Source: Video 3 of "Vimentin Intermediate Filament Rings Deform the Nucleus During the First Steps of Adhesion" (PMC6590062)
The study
The authors let cultured human cells that have been detached settle again on a surface, and follow how the vimentin intermediate filament network is arranged during the first hours of adhesion and spreading, and how this relates to the nucleus.

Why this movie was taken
Fixed cells gave only separate time points, so live cells were filmed over several hours of spreading. The cells are hTERT-RPE1 (human retinal pigmented epithelium), genome-edited to express mEmerald-vimentin (green) and mTagRFP-tubulin (red, microtubules); the nucleus is blue. No drug treatment is mentioned. It is a single-panel spinning-disk confocal time-lapse. The printed clock runs from 00:00 to 15:00 hours in 91 frames, which works out at about 10 min per frame. It is not stated how long after plating the clock starts, nor which dish coating was used here. Scale bar 10 µm.

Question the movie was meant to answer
How do the arrangement of vimentin and the shape of the nucleus change over time as the cells spread, and is there any relation between the two?

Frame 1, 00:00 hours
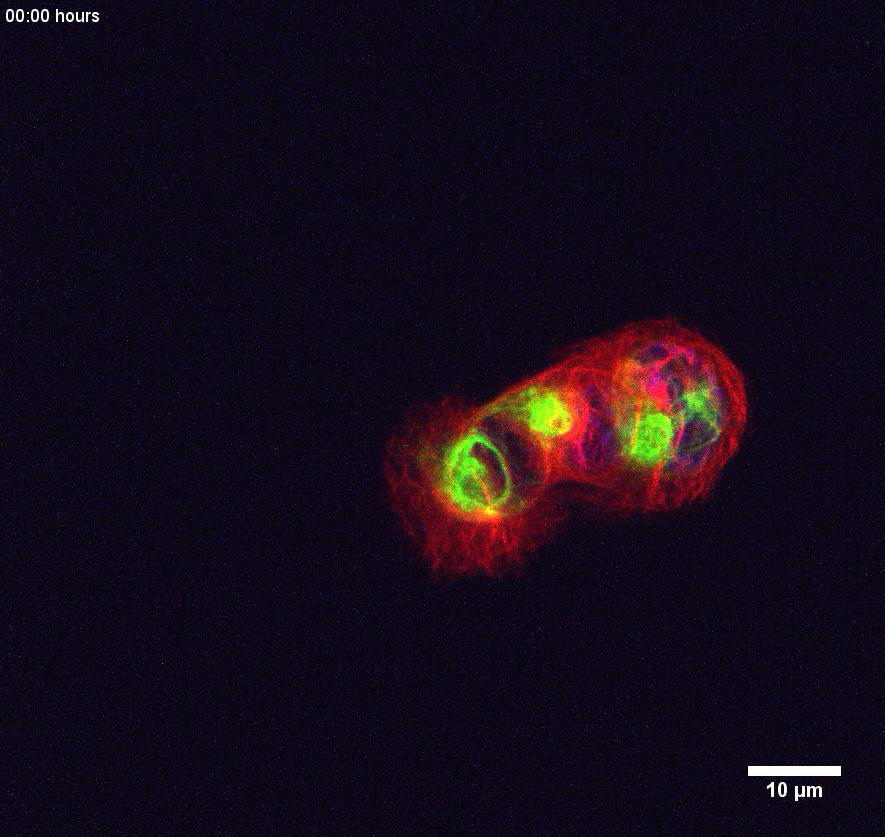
These RPE1 cells, freshly settled after detachment, are rebuilding their cytoskeleton as they spread. Microtubules are stiff, dynamic polymers that reach the cell edge and serve as tracks. Vimentin forms tough, flexible, long-lived filaments that, in other work, kinesin-1 and dynein move along microtubules and plectin and nesprin-3 tie to the nuclear envelope [PMC12989643]. As a cell flattens, actin tension and the falling cell height normally press on the nucleus, so a vimentin network around it could cushion, grip or indent it. The movie asks whether vimentin arrangement and nuclear shape change together.

The cells are still early in spreading: a group about 40 µm long holds three nuclei, so probably three touching cells. Their microtubules already fill the cytoplasm, fanning toward the margin at one end and curving along the rounded edge at the other. Vimentin lags behind, held centrally in dense knots and a ring-like cage, with almost none in the microtubule-rich periphery, so the tracks are in place before vimentin has spread along them. The nucleus beside the ring is only faintly labelled. The middle one is compact and oval. The one in the rounded end is a bent, C-shaped body about 15 µm long whose hollow faces a dense vimentin knot, so this nucleus is already deeply indented when filming starts.

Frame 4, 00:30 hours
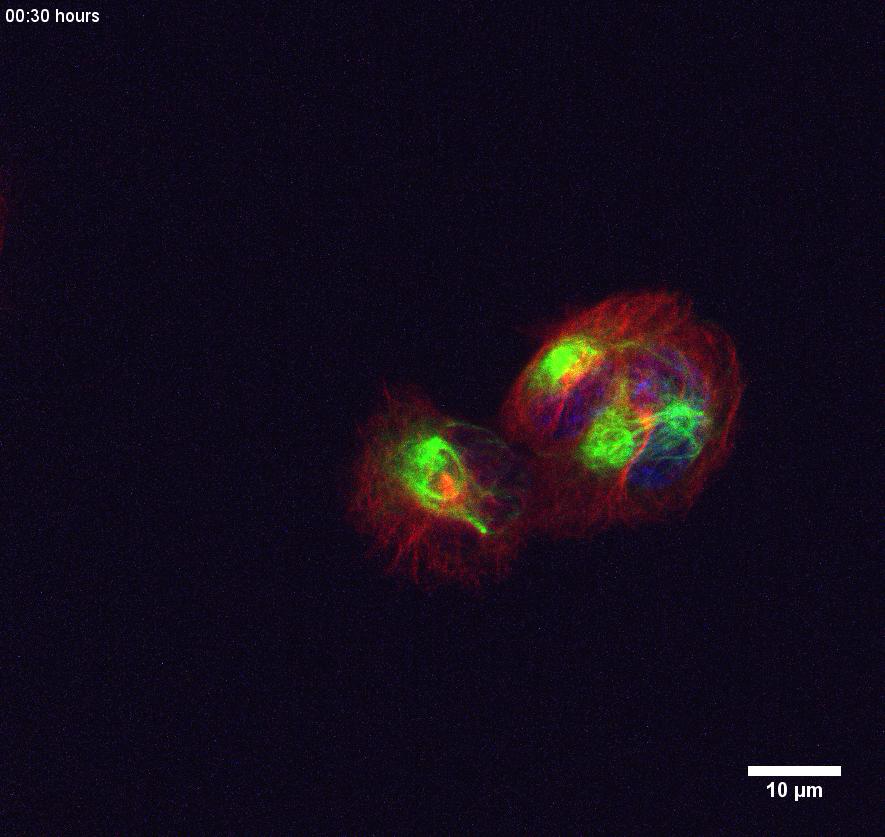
The cells are sorting themselves out as they spread: the outer cell on the ring side is drawing away from its neighbours, and a cleft opens where their shared margin ran straight and taut until the last ten minutes. Opposing traction probably loosened this contact, although the cells still meet below. The two cells that stay together press their nuclei closer, and each nucleus has its own bright tubulin focus, probably a centrosome, which supports the count of three cells.

Vimentin is reorganizing but not yet dispersing. The ring has condensed into a cap around its cell's tubulin focus, with a tapered tail and thin strands skirting the adjacent dark oval, the poorly labelled nucleus. In the farthest cell, the C-shaped nucleus stays in one piece, and vimentin and microtubule bundles run out from the hollow across its waist to the opposite side. The indentation is therefore real, but it was there before these bundles became prominent. Microtubules along the upper margin now splay outward instead of curving along it, still well ahead of vimentin.

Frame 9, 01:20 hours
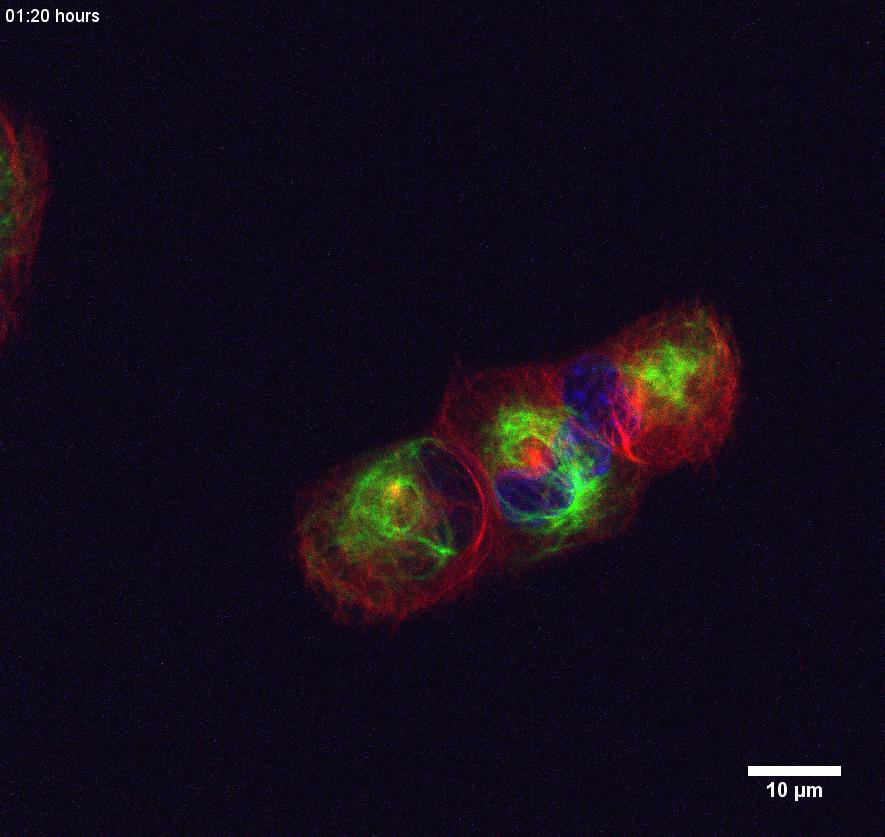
The two cells that stayed together swap places, and the group straightens into a chain of three. The cell with the C-shaped nucleus slides beneath its partner: its nucleus travels about 14 µm, from the outer end to the middle of the group. The partner becomes the new end cell. Its vimentin cap and tubulin focus swing from one side of its nucleus to the other, mostly by 01:00, leaving that nucleus trailing against the middle cell. The opposite end cell also keeps its nucleus on the contact side. In other cells, contacts can bias the nucleus toward neighbours and the centrosome toward free edges; that could be acting here. The earlier cleft between cells is closing as the middle cell spreads back against its neighbour.

Vimentin is now dispersing: the compact caps loosen into meshes, probably through transport along microtubules, though flattening could add to their dimming.

In the middle cell, parallel bundles fan across the waist of the nucleus around 00:50. By 01:20 vimentin and the tubulin focus sit in the hollow, with strands wrapping the lobes' outer borders. The indentation thus faces the centrosome, but this cannot show whether vimentin, microtubules or both hold it.

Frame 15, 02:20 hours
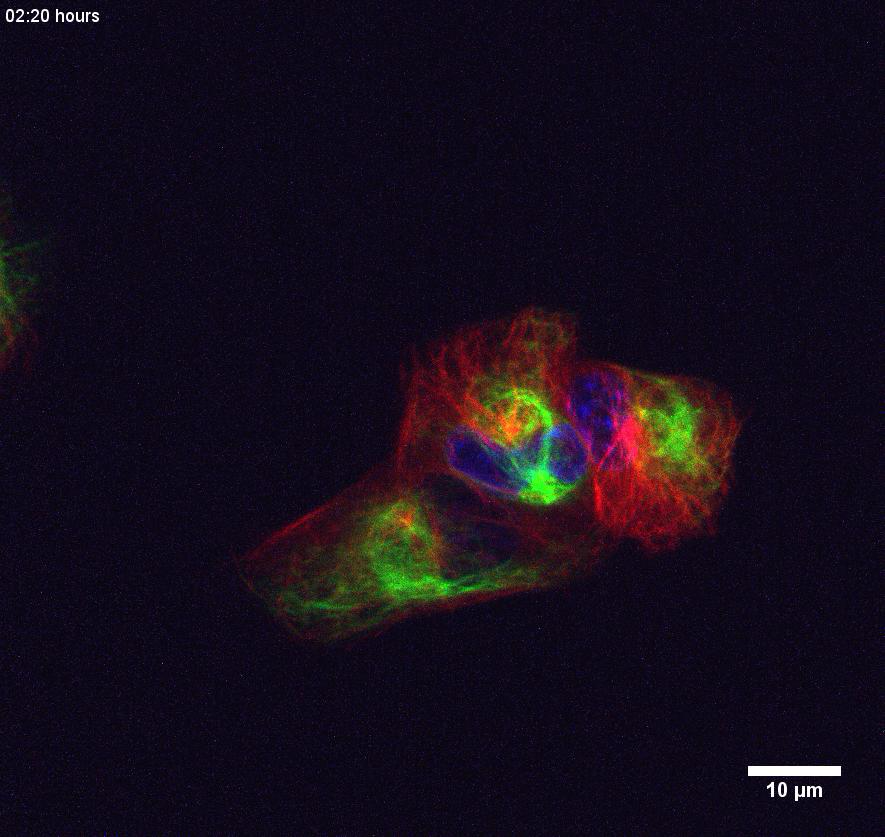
The cells are now spreading asymmetrically, and vimentin follows in some protrusions. The end cell with the faint nucleus has elongated to roughly 40 µm. Its vimentin streams into the free end and, from about 01:40, gathers into bundles along one side, passing the nucleus toward the rear. Microtubules probably guide this alignment, while traction may pull the bundles straight.

The middle cell builds a vimentin-rich protrusion, loses it after 02:00 as its elongating neighbour extends along that side, and spreads on the opposite side; crowding may drive the switch. In the other end cell, a new microtubule-rich lobe is still nearly empty of vimentin.

In the middle cell, vimentin gathers from a fan into a strap, clear by 02:00, that runs from the centrosomal region across the nucleus to a dense knot. The nuclear lobes persist beside it although the tubulin focus now sits off the cleft, so I would shift the suspected cause of the indentation from centrosome to strap. Nuclear signal continues under the strap almost undimmed, so the lobes are parts of one nucleus. The nucleus was indented before the strap formed, so the strap may deepen or hold a fold that already existed.

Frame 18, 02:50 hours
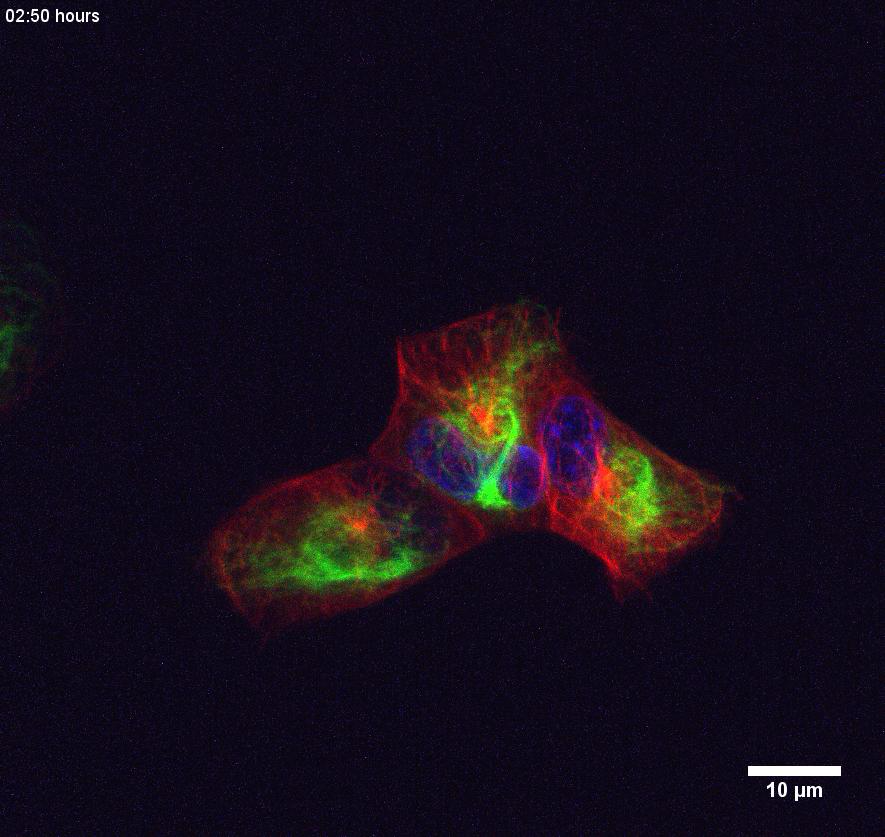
The elongated end cell lets go of its rear. Between 02:30 and 02:40 the tail that ran beneath the middle cell pulls in by about 12 µm, while the free end advances only slightly, so the cell shortens to about 30 µm. So abrupt a recoil suggests that adhesions failed under actomyosin tension, though neither is labelled. Its long vimentin bundles draw in with the tail, curving around the nucleus and gathering into a thicker band; they did not hold the cell stretched. The vacated side becomes a concave free edge, and the opposite end cell extends its microtubule-rich lobe into a point, with vimentin beginning to enter its base.

In the middle cell, vimentin spreads farther from the centrosomal region into the upper protrusion, yet the strap persists and narrows into a straighter cord. The larger nuclear lobe rounds and broadens while the cleft stays aligned with the cord. This strengthens the link between strap and nuclear shape. A neck of nuclear signal still joins the lobes under the cord, so this looks like one nucleus pinched at its waist; the cord could be squeezing that neck or settling into a fold made earlier.

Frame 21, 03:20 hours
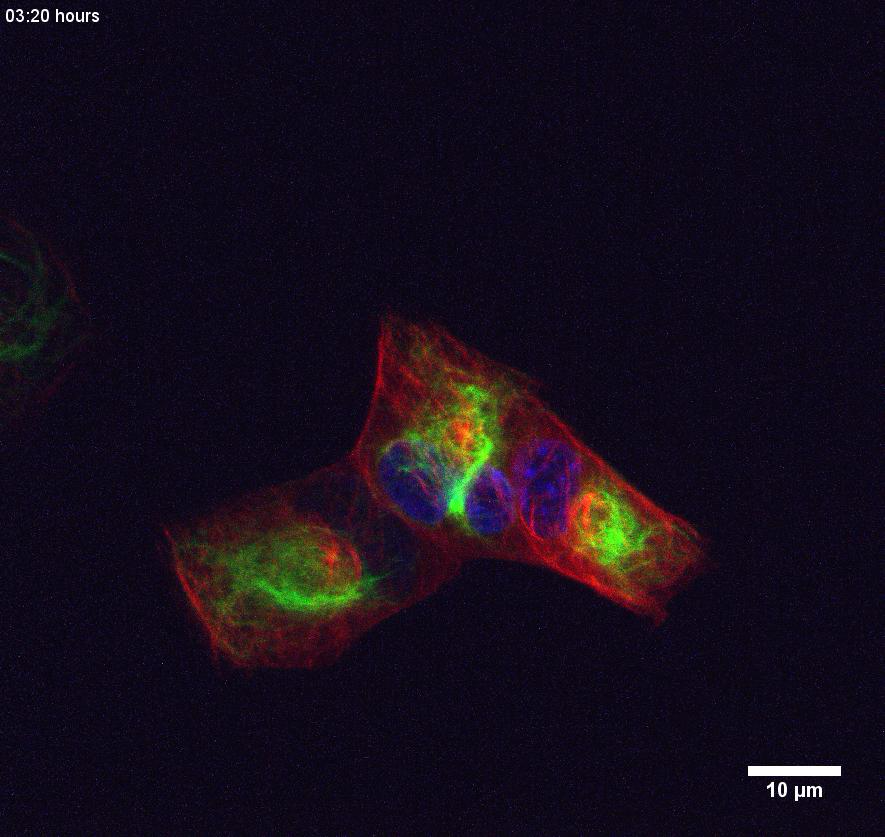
The end cell that recoiled now leads again. It broadens into a nearly straight free edge that advances about 5 µm, with vimentin fanning toward it. Its centrosome and a dense vimentin arc stay on the front side, while the faint nucleus trails at the contact and loses most of the strands that covered it. Its neighbours' nuclei shift about 4–5 µm the same way, so traction through the contacts may be pulling the chain along, although stage drift could contribute.

The middle cell withdraws one vimentin-rich corner by 03:10, and vimentin falls back toward the centrosome. The opposite corner then extends, and thin vimentin follows. The opposite end cell takes its pointed lobe into a straighter flank lined by microtubules, with vimentin still mostly around the centrosome.

The middle cell's cord and cleft travel together through this movement while the basal knot shrinks and the smaller nuclear lobe enlarges. The lobes stay joined by a neck, with the cord lying across it. This stable pairing suggests vimentin and nucleus are mechanically coupled, but whether the cord squeezes the neck or rests in an existing fold remains unresolved.

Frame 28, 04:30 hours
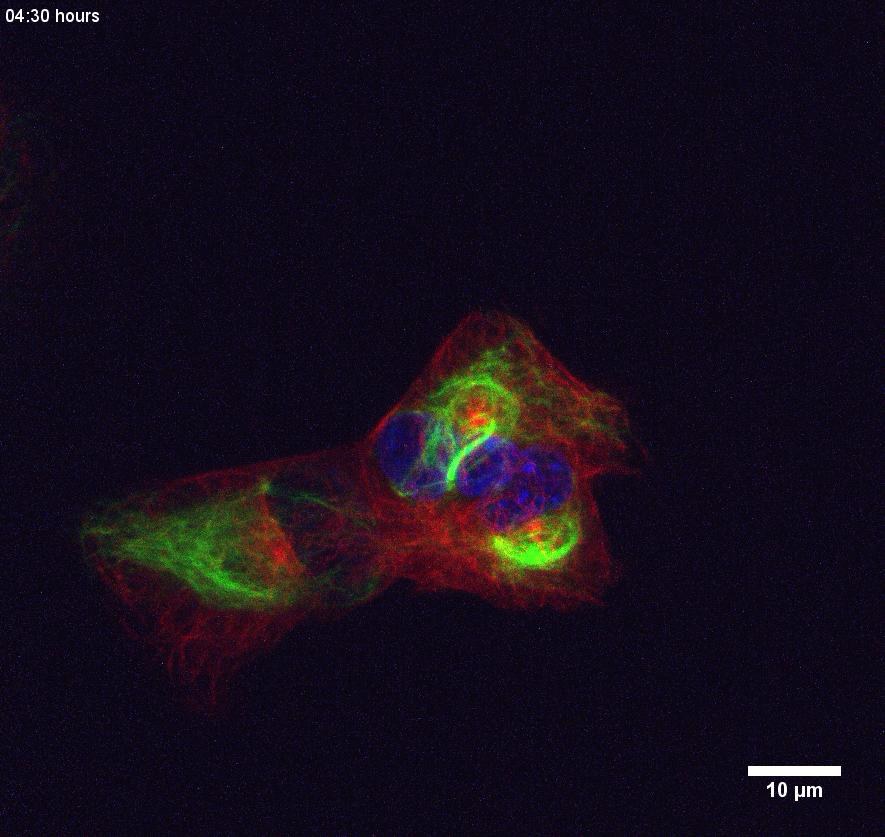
Spreading proves reversible, and vimentin follows each cell's shape. One end cell re-elongates, its free tip advancing about 9 µm while vimentin gathers into a stream from the centrosome to the tip. By 04:30 a side lobe has filled with microtubules but almost no vimentin, repeating the earlier lag.

The opposite end cell loses its outward extension, most abruptly after 04:10. Its centrosome and vimentin swing around the nucleus, and vimentin compacts into a bright crescent, so dispersal is not one-way; loss of adhesion and inward contraction probably crowd the network. Its nucleus, narrow and concave toward the centrosome around 03:30, broadens, then presses against or overlaps the middle cell's smaller nuclear lobe. The middle cell advances into the vacated side, with vimentin following.

The middle cell's cord stays in the cleft as the lobes change shape, and vimentin forms a ring around the centrosome and, transiently, a basket over the larger lobe. This persistence favours a lasting mechanical association, but neighbour pressure now also confounds nuclear shape.

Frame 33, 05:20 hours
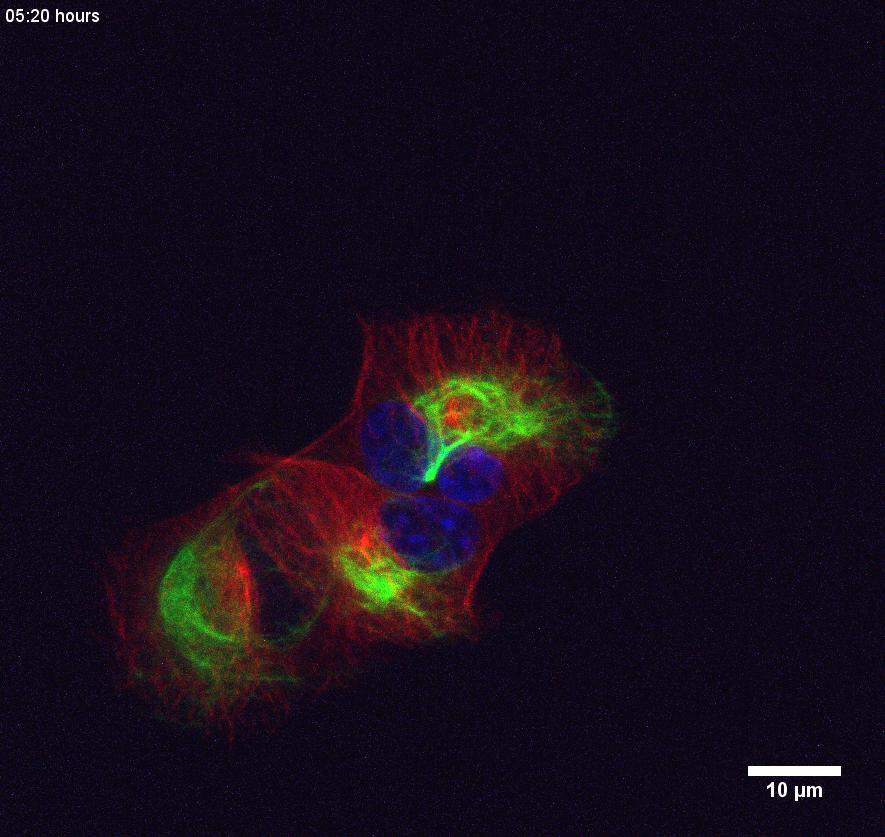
The lower end cell repolarizes and crawls along the chain toward its elongated neighbour. Its vimentin and centrosome lead, travelling about 17 µm while its nucleus follows by about 12 µm, and the compact crescent loosens into a mesh with bundles reaching a new corner, so compaction was reversible too. As this cell approaches, the elongated cell shortens its tip and broadens toward its microtubule-filled lobe. Its vimentin stream folds, mostly between 04:50 and 05:00, into an arc around the centrosome, and some later enters the lobe. Crowding or lost tip adhesion could cause this. The middle cell spreads outward with radial microtubules, still almost free of vimentin.

The middle cell's strap becomes a short wedge tapering to a bright point in the nuclear cleft. The neighbour's nucleus stops overlapping the smaller lobe by 05:00, though it still abuts from below, and that lobe looks rounder and more distinct. Overlap or compression from that nucleus is therefore not needed to maintain the cleft. Because the lobes were joined by a continuous neck up to 04:20, they are most simply one nucleus, with vimentin lying at, and possibly holding, its constriction.

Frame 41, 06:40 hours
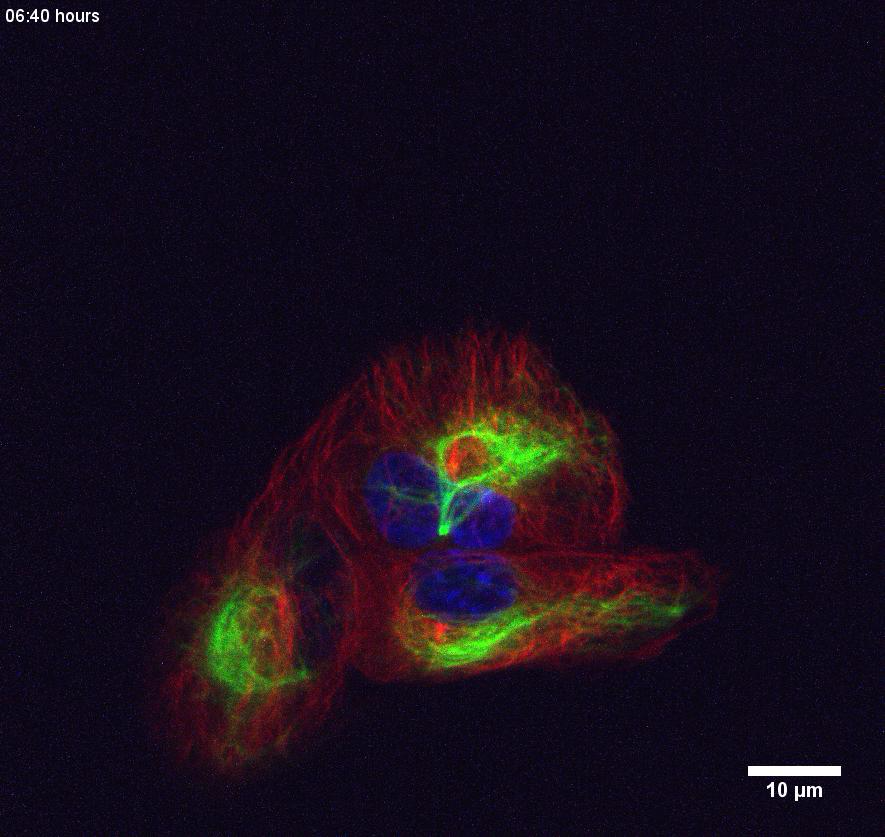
The lower end cell reverses direction, and this time vimentin keeps pace with the new protrusion. It gives up its approach to the left-hand neighbour, rounding off there with microtubules curving along the margin by 06:00, while vimentin swings beneath the nucleus. A thin tip extends the other way by 06:10, and vimentin bundles nearly fill it by 06:30, giving a cell about 40 µm long. The centrosome stays on the far side of the nucleus from this tip, so it does not lead here; vimentin already aligned that way was probably drawn along.

The neighbour spreads outward until 06:10, then loses about 10 µm by 06:30, as if adhesions failed. Its vimentin strands, which had looped around the dark nucleus, compact around the centrosome, and the nuclear space narrows.

The middle cell's wedge stays in the cleft, but by 06:40 it forks, sending strands from one bright point across both lobes. Nuclear signal passes between the lobes almost undimmed. Vimentin may therefore wrap the neck of one folded nucleus, with the fork showing the wrapping strands at an angle.

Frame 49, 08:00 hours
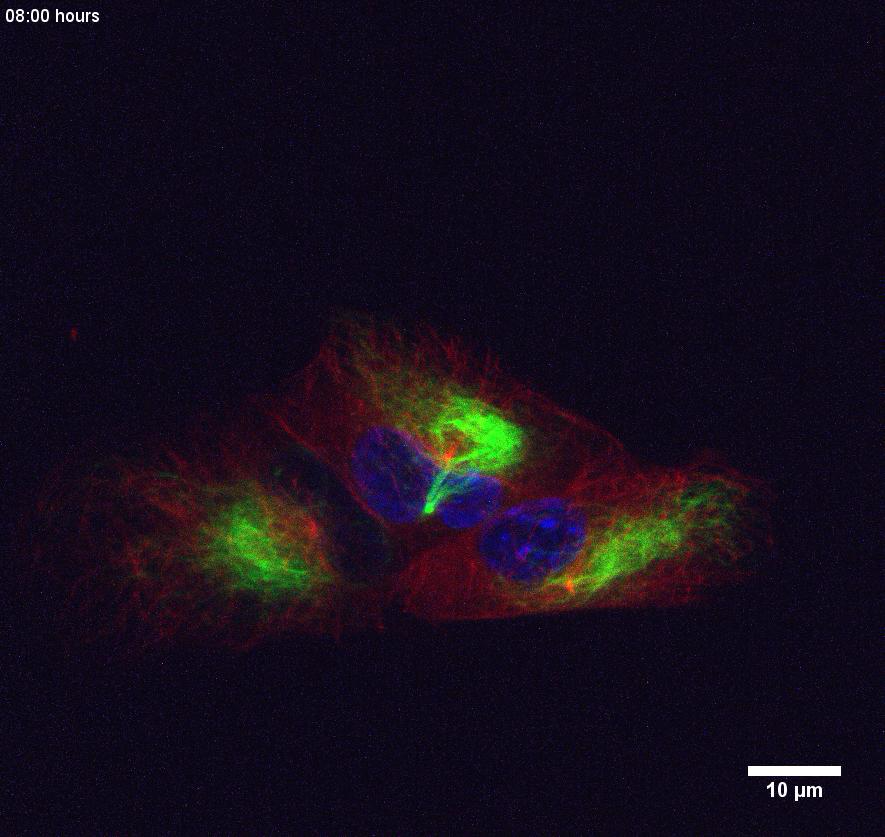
The lower end cell converts its side-extended tip into a true front. Its rear rounds up between 06:50 and 07:10, and the tip broadens and advances about 5 µm by 08:00. By about 07:30 the centrosome has passed beneath the nucleus to the tip side, so here polarity follows protrusion. Vimentin gathers ahead of the nucleus, whose overlying strands fade as it becomes rounder. The rear re-extends with microtubules but almost no vimentin.

The opposite end cell turns outward after 07:20, withdrawing its lower lobe. Its compact vimentin loosens into a fan behind a microtubule-rich edge, with the centrosome between vimentin and nucleus.

The middle cell loses its rounded flank beside the lower cell. Vimentin condenses near the centrosome, then enters the opposite corner. Its strand over the larger lobe is gone by about 07:20, yet the cleft and wedge persist. This weakens my suggestion that vimentin straddling both lobes binds them; the wedge, still fanning over the smaller lobe, is the lasting association.

